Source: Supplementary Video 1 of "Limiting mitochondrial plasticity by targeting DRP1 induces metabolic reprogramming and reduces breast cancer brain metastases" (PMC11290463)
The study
The authors compare parental HER2+ human breast cancer cells with latent brain-metastatic cells derived from them in mice, and ask how each handles fatty acids in the lipid-rich brain environment, where tumour cells meet astrocytes.

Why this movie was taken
It is part of a co-culture assay. Mouse cortical astrocytes were loaded with the fluorescent fatty acid BODIPY-558/568-C12 (2 µM, about 24 h), washed three times, and joined by freshly trypsinised cancer cells in low-serum medium. Single panel, live spinning-disk confocal at 37 °C: astrocytes are seen in bright field only; cancer cells are green (green cell tracker dye in the methods; the main text says GFP+); BODIPY-C12 is listed as red but looks orange-yellow here. From the file order the cancer cells are most likely parental HCC1954; the frames carry no label, so the matching latent-cell movie cannot be fully excluded. 18 frames; frame interval and scale not given.

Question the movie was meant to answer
Where is the fluorescent fatty acid over time in the co-culture, and does its distribution change?

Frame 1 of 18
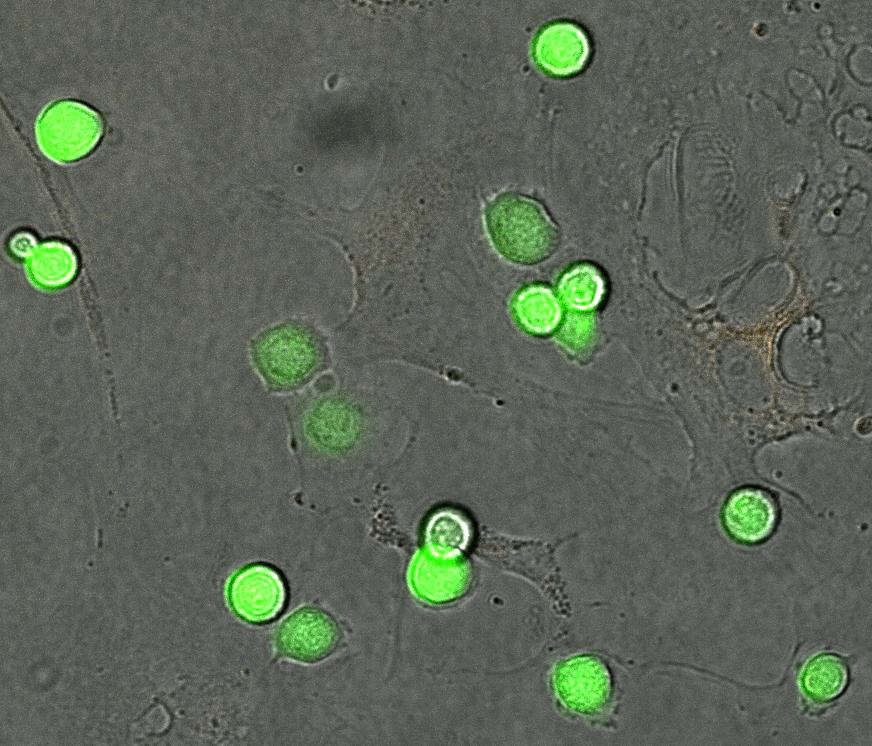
Two cell types share this dish: mouse astrocytes carrying a traceable fatty acid, and human HER2+ breast cancer cells, probably parental HCC1954, just added on top. Astrocytes are known to import fatty acids, activate them to acyl-CoA, and either build them into membranes, oxidise them or store them as triglyceride in lipid droplets. They can release lipid again after lipolysis or on lipoprotein particles, and tumour cells can take it up through transporters and binding proteins. Because the astrocytes were loaded and then washed, BODIPY-C12 appearing in cancer cells would most likely have come from astrocytes, though leftover free dye is possible.

At the start, the astrocytes are the visible holders of the C12. It is faint and granular in the body of a branched astrocyte and in a broad, flat one near the centre, consistent with internal membranes and small droplets. A granule-packed cell beneath a pair of cancer cells carries only a trace; its dark granules could be droplets or lysosomes.

The cancer cells are mostly still spheres, as expected after trypsin, while a few have flattened and put out short fringes, so attachment has begun. None shows clear C12, although strong tracker signal could hide small amounts.

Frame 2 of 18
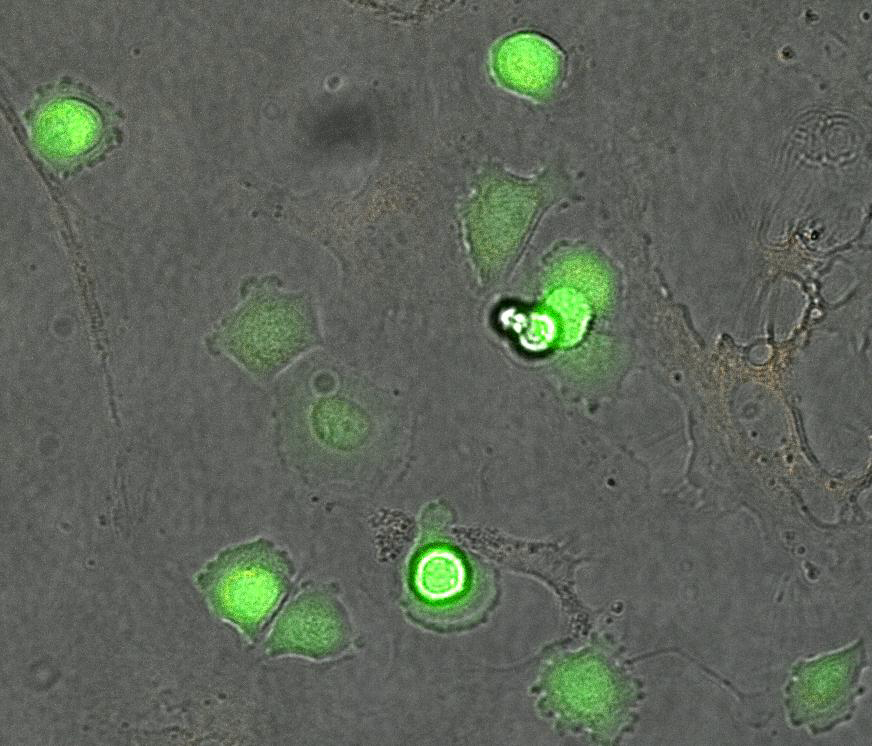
The cancer cells are now attaching and spreading. Most former spheres have become flat polygons or discs edged with scalloped ruffles, including the isolated cell beside the long process and the pair at lower left. Such spreading typically comes from integrin adhesion driving Arp2/3-dependent actin protrusion. Their tracker looks dimmer mainly because each cell is thinner, so this need not mean dye loss. A few cells lag. In the pair over the granule-packed astrocyte, one cell has spread while the other is still a sphere, apparently sitting on top of it. The central cluster carries a compact, refractile, blebbed body, which could be a cell still settling or one that is dying. The rounded cell below the branched astrocyte and the doublet at far left are gone, probably because they never attached firmly.

C12 remains clearest in the branched astrocyte, whose arms and the gaps between them have been remodelled. Faint warm specks overlie tracker in a few cancer cells, notably at lower left. They may be the first acquired fatty acid, but are too weak to establish transfer.

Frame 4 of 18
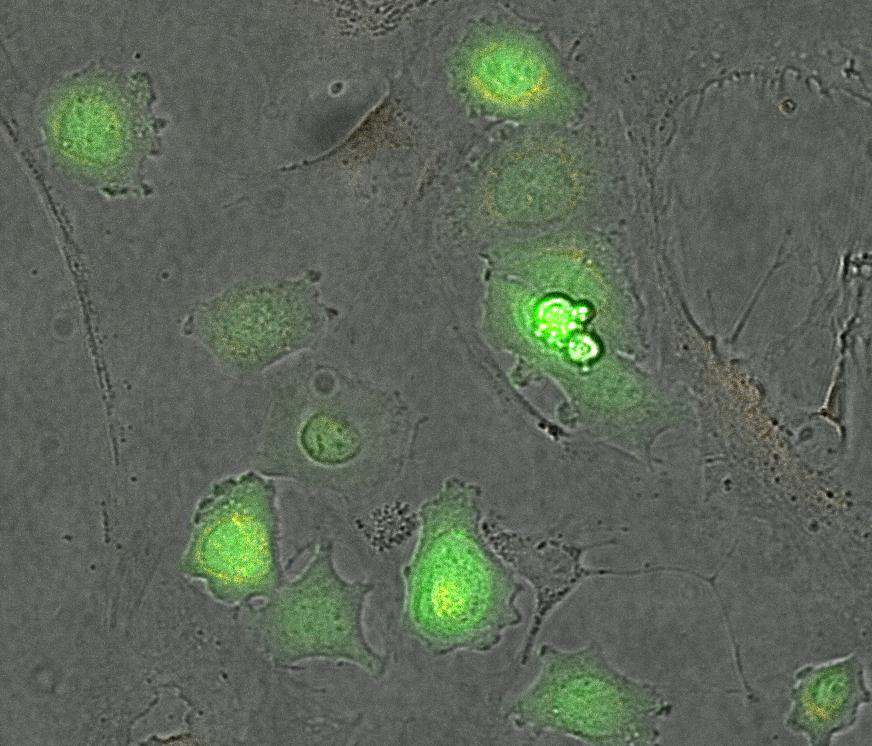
Several cancer cells now hold C12 inside them, which makes uptake much more convincing than the earlier specks did. It forms a granular ring or cap beside the nucleus in the top cell, the flattened cell just below it, the left cell of the lower-left pair and the small cell at lower right, and a bright patch in the stacked pair over the granule-packed astrocyte. Bleed-through from the tracker is unlikely to explain this: at the start the spill amounted to only about a sixth of the tracker signal, and the ring is clear even in a dim cell. The location suggests ER or Golgi membranes, where C12 is probably activated and esterified, perhaps with early droplets; in placental cytotrophoblasts and hepatocytes, new BODIPY-C12 droplets can appear within minutes [PMC4849650]. Uptake is uneven: the lower-left partner has almost none.

The late sphere has flattened onto its partner, so attachment is nearly complete. The refractile body in the cluster now bears many tracker-filled blebs. A dying cell would do this, but so would a healthy one blebbing while it settles. The branched astrocyte has retracted its network into a spindle and the central one has contracted; both still carry C12, perhaps somewhat less than at the start. The route, by secretion, contact or residual free dye, remains open.

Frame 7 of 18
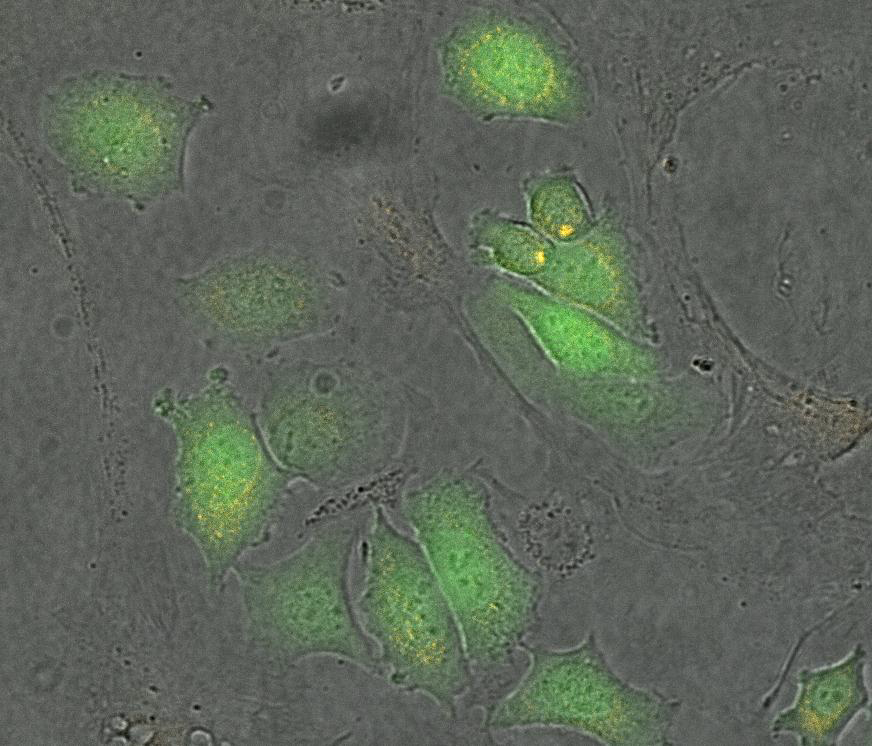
The fatty acid is now in most cancer cells, and it is moving within them; summed over the cancer cells it is about a third higher than in frame 4. The far-left cell holds about what it did before, but its C12 stands out more as its tracker thins. In the left cell the perinuclear ring has loosened into scattered granules as the cell elongates. Dispersal of C12-bearing membranes or new small droplets would both look like this; flattening also spreads organelles out. Uptake remains uneven, and both astrocytes still hold C12, although the branched one's C12-bearing body is sliding toward the edge of the field.

Below the top cell, the dim flat cell has been replaced by two small, compact cells, each with an intense C12 spot. It most likely divided, sharing its fatty acid between the daughters, although rounding and cleavage were not caught. The spots probably reflect organelles packed into small, thick cells more than sudden uptake.

The stacked pair over the granule-packed astrocyte has separated: the C12-rich upper cell slid off and spread beside its C12-poor neighbour. In the cluster the blebbed body is gone and three spread cells lie where three cells first landed, so it most likely was a cell that blebbed and then flattened, not one that died.

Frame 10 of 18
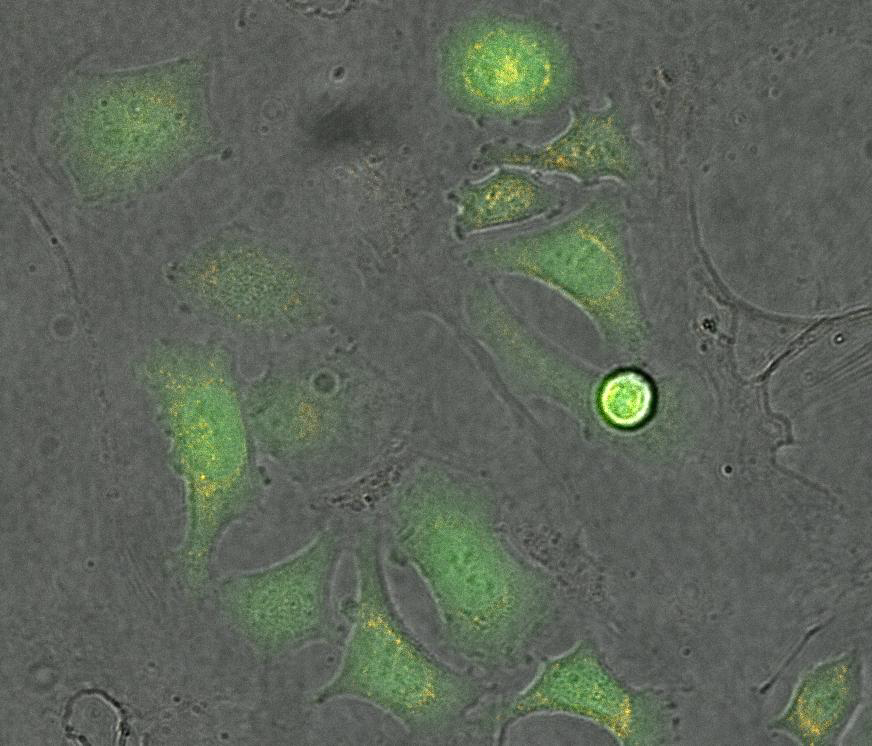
The fatty acid in view is shifting toward the cancer cells, but the two astrocytes lose theirs in different ways. The branched astrocyte's C12-rich body has moved to the edge of the field and out of view, leaving only thin processes, so its loss says nothing about donation. The central astrocyte stays in view and fades to roughly a tenth of its frame 7 C12, while the cancer cells together hold slightly more, in clearer perinuclear arcs and granules. Because the cancer-cell signal did not fade too, uniform bleaching is unlikely. Donation fits, but oxidation, thinning of the astrocyte or focus could contribute.

The two small cells separated and spread as their single, facing C12 spots broke into scattered granules. This supports recent division: the spots were probably clustered membranes or droplets redistributing as the daughters reorganised.

The bright spindle cell in the cluster narrowed, then rounded abruptly and remained a smooth sphere, with C12 inside. Mitotic rounding is likely, though detachment before death is possible without visible chromosomes. Neighbours are also elongating and opening gaps, consistent with active migration.

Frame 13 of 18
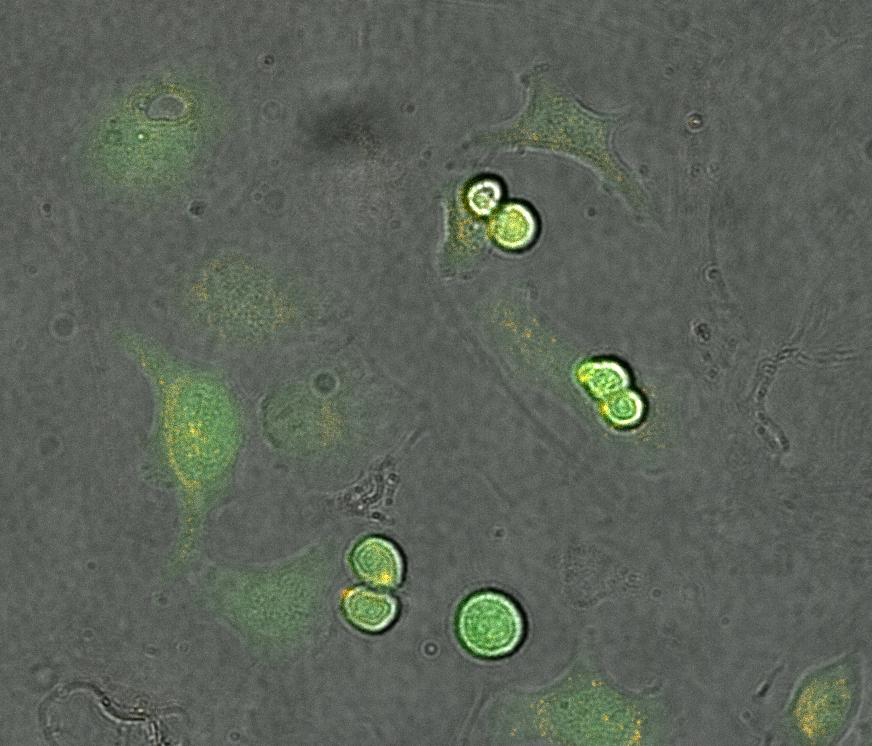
The cancer cells are proliferating, and dividing cells are handing their fatty acid on to daughters. After staying round for three frames, the smooth sphere in the cluster cleaves into two main lobes, with a small third one beside them, all carrying tracker and C12; this settles its rounding as mitotic. The C12-rich cell at lower centre rounded and split within two frames. Its C12 is gathered beside the new boundary in one daughter and off to one side in the other, perhaps in reassembling membranes: in other mammalian cells the Golgi re-forms at telophase partly next to the midbody [PMC4679863]. C12 brightening in rounded cells probably reflects thickness more than new uptake. The C12-poor neighbour has rounded too, so a heavy visible C12 load does not seem to be required for that step.

Not every outcome is clear. The triangular cell rounded, and an unequal pair now sits near its site; the smaller, refractile body may be a daughter or a dying cell. The top cell rounded, became pear-shaped and disappeared, probably by detaching.

The far-left cell's small vesicles have merged or been replaced by one large vacuole, perhaps by macropinosome fusion, with C12-bearing membranes around it. On the right, the thin processes left by the branched astrocyte have become beaded, suggesting stress or retraction. Another astrocyte curling in at the lower-left edge still carries faint C12.

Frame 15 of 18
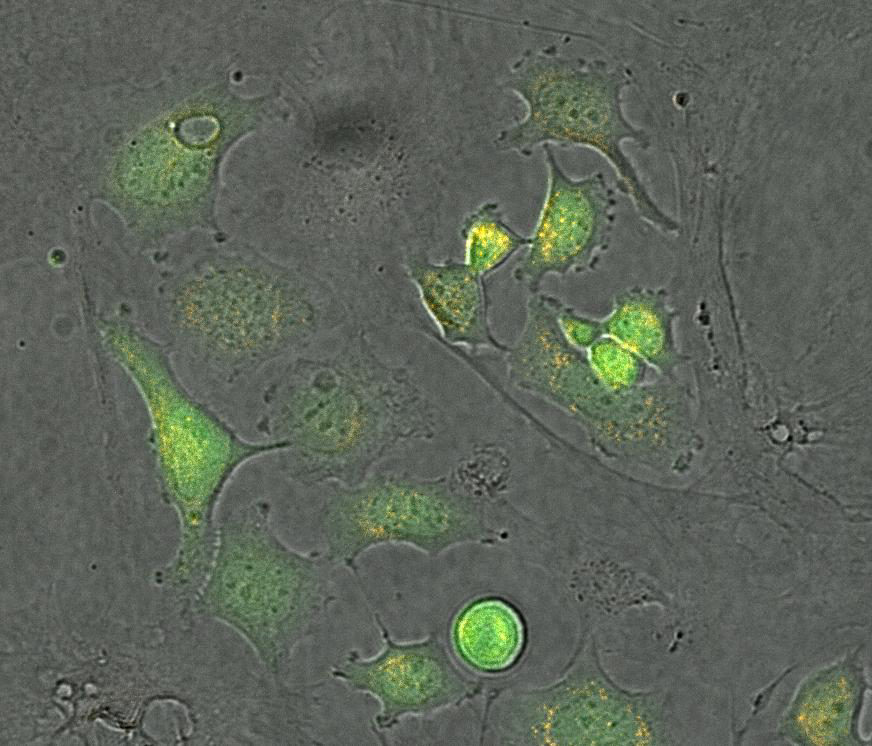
The cancer cells are completing division and spreading again, so the fatty acid they acquired now sits in both daughters as scattered granules. The lower-centre daughters flatten quickly, then migrate apart with only thin processes between them, and their C12 disperses as the cells reorganise. The small refractile body that I thought might be dying also attaches, carries dense C12 and stays joined to its larger partner by a thin strand, so it is probably a viable daughter of an unequal division. Flat, non-dividing cells gain distinct granules as well, notably the one beneath the cluster, which suggests that C12 is being sorted into droplets or other compact stores.

The cluster division has left two large bodies and one small one, all with tracker and C12. This could be a three-way mitosis, plausible in an aneuploid line, or a shed cytoplasmic fragment. The C12-poor round cell has not yet divided, but three frames of rounding is what the cluster cell needed too, so nothing suggests a delay. Its internal C12 rises several-fold while tracker rises by about a third; sharper focus probably explains part of this.

The central astrocyte persists as a thin sheet of dark granules without clear C12, and the granule-packed cell has shrunk into clumps. The astrocyte at the lower-left edge still holds a faint trace, so astrocyte C12 is not gone everywhere.

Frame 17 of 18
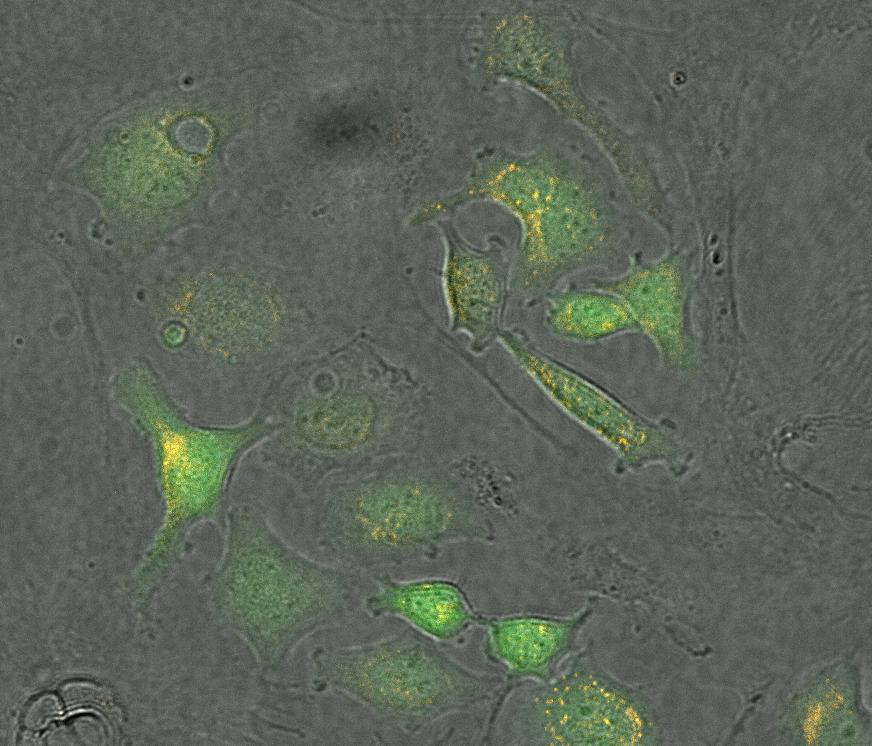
The C12-poor round cell divides. It splits into two nearly equal spheres that flatten quickly, still joined by a thin bridge awaiting abscission. Each daughter receives small C12 patches, so even a modest lipid load is shared out.

The unequal pair behaves differently. The smaller daughter elongates while tethered, then only one enlarged cell is visible, with a C12-studded tail and a granular arc along one side. Cleavage may have regressed, producing a binucleate cell, or one daughter may overlie the other; without labelled nuclei this stays open. In the cluster, the small third body is gone and two spread daughters remain, which weakens three-way mitosis and favours a fragment that was resorbed or shed. Small tracker-bearing spheres and a blebbed refractile body do drift through the field, so cancer cells are also shedding fragments or dying.

The flat cell beneath the cluster contracts into a migrating spindle, packing its existing C12 granules together, so their brightness need not mean new uptake. The cell at the lower edge, by contrast, stays flat while its ring of C12 granules grows brighter, which looks more like continued storage in lipid droplets. Most visible fatty acid is now in cancer cells, but the astrocyte at the lower-left edge still carries some.

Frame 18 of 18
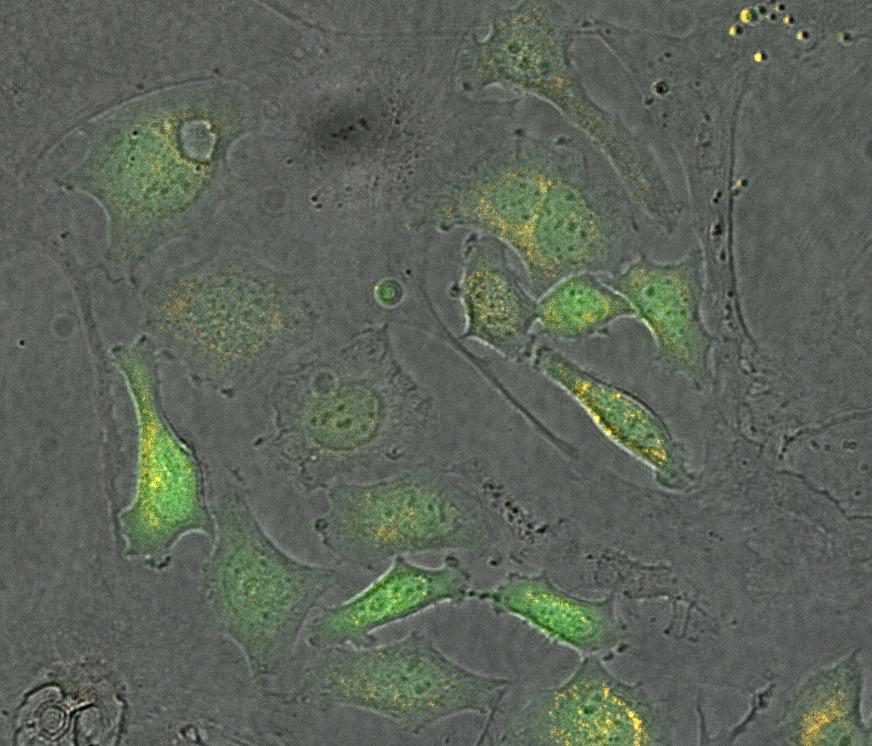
The cancer cells keep the fatty acid as they finish dividing and resume migration. The last-dividing pair has stretched into two flat, polarised cells joined only by a thin, beaded strand, consistent with abscission nearing completion, and their C12 patches have dispersed into granules around the nuclei. The brightly tracked cell at left has withdrawn its side arm and elongated, drawing its C12 out along one flank. The flat cell at the lower edge now has about twice the C12 it had in frame 10 at the same tracker level, packed into discrete bright granules, so thickening alone does not explain its gain; lipid droplets filling with esterified C12 would.

The enlarged cell now shows two nucleus-like domains separated by a C12-lined seam within what looks like one shared outline. This favours a binucleate cell after failed cytokinesis, though two tightly apposed daughters remain possible.

Intensely C12-positive droplets with little or no tracker have appeared at upper right. They are probably lipid droplets of an astrocyte moving into view, or debris from a dead cell. Overall, the C12 in view shifts toward cancer cells, but the transfer route and astrocyte health remain unresolved.

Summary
The co-culture shows fatty acid appearing in cancer cells and accumulating there beside astrocytes that were loaded with it. In frame 1, preloaded astrocytes hold faint granular BODIPY-C12, while most cancer cells are spheres without clear C12. By frames 2–4 the cancer cells attach and spread, and several gain C12 around the nucleus, probably in ER or Golgi membranes or early lipid droplets. By frame 7 most contain some, and their summed C12 nearly doubles between frames 4 and 18. The two best-loaded astrocytes lose theirs differently: the branched one moves its C12-rich body out of the field between frames 7 and 10, while the central one stays and fades to about a tenth. From frame 9 several cancer cells round, and most then divide; daughters inherit C12, which disperses as they spread and migrate, and a flat cell at the lower edge builds a ring of bright granules. One astrocyte persists as a dark granular sheet, the granule-packed cell shrinks to clumps, and one at the lower-left edge keeps a little C12, so astrocyte decline is uneven. Secretion, contact, uptake of debris and leftover free dye all remain possible routes. Elapsed time cannot be given because the frame interval is unknown.

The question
The movie answers this partly. The distribution changes clearly: C12 is visible in astrocytes but not clearly in cancer cells in frame 1, in both in frames 4–7, and mainly in cancer cells from frame 10. It never becomes exclusive to them, since the lower-left astrocyte keeps a trace and intense droplets with little or no tracker appear in frame 18. The washed, preloaded astrocytes are the likely source, but no transfer event is seen. Only the central astrocyte shows loss within view, and this could also reflect thinning, metabolism or focus. The rise in cancer cells is better supported: it exceeds tracker spill, and in the lower-edge cell C12 doubles from frame 10 to 18 at constant tracker. In the companion movie of parental cells given C12 directly, cells become C12-positive without astrocytes, so carried-over free dye could contribute. Fractionating the medium by centrifugation, as in a published neuron–glia assay, would separate debris, particles and free fatty acid [PMC9285924]. The movie supports net accumulation in cancer cells without proving its route, its amount or active donation.

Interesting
C12 loading differs persistently between neighbours. The lower-left polygonal cell stays C12-poor from frame 4 to 18, gaining only faint specks, beside richer cells. Differences in uptake, esterification or oxidation could explain this. I am confident of the contrast, but not its cause; sorting high- and low-C12 cells, then measuring transporters, triglyceride and oxidation, would test it.

One division may have failed. An unequal tethered pair in frame 15 is followed by an enlarged cell with two nucleus-like domains and a C12-lined seam in frame 18. Binucleation could promote aneuploidy, but apposed daughters remain possible, so my confidence is low to moderate. Labelled histone and membrane, imaged in 3D at short intervals, would decide.

The far-left cell shows small vesicles in frames 11–12 and one large vacuole by frame 13, with C12 around it through frame 18. Macropinocytosis could supply lipid, although C12 may simply lie in displaced organelles. The vacuole is clear, its origin speculative; fluorescent dextran, LAMP1 labelling and EIPA would test it.

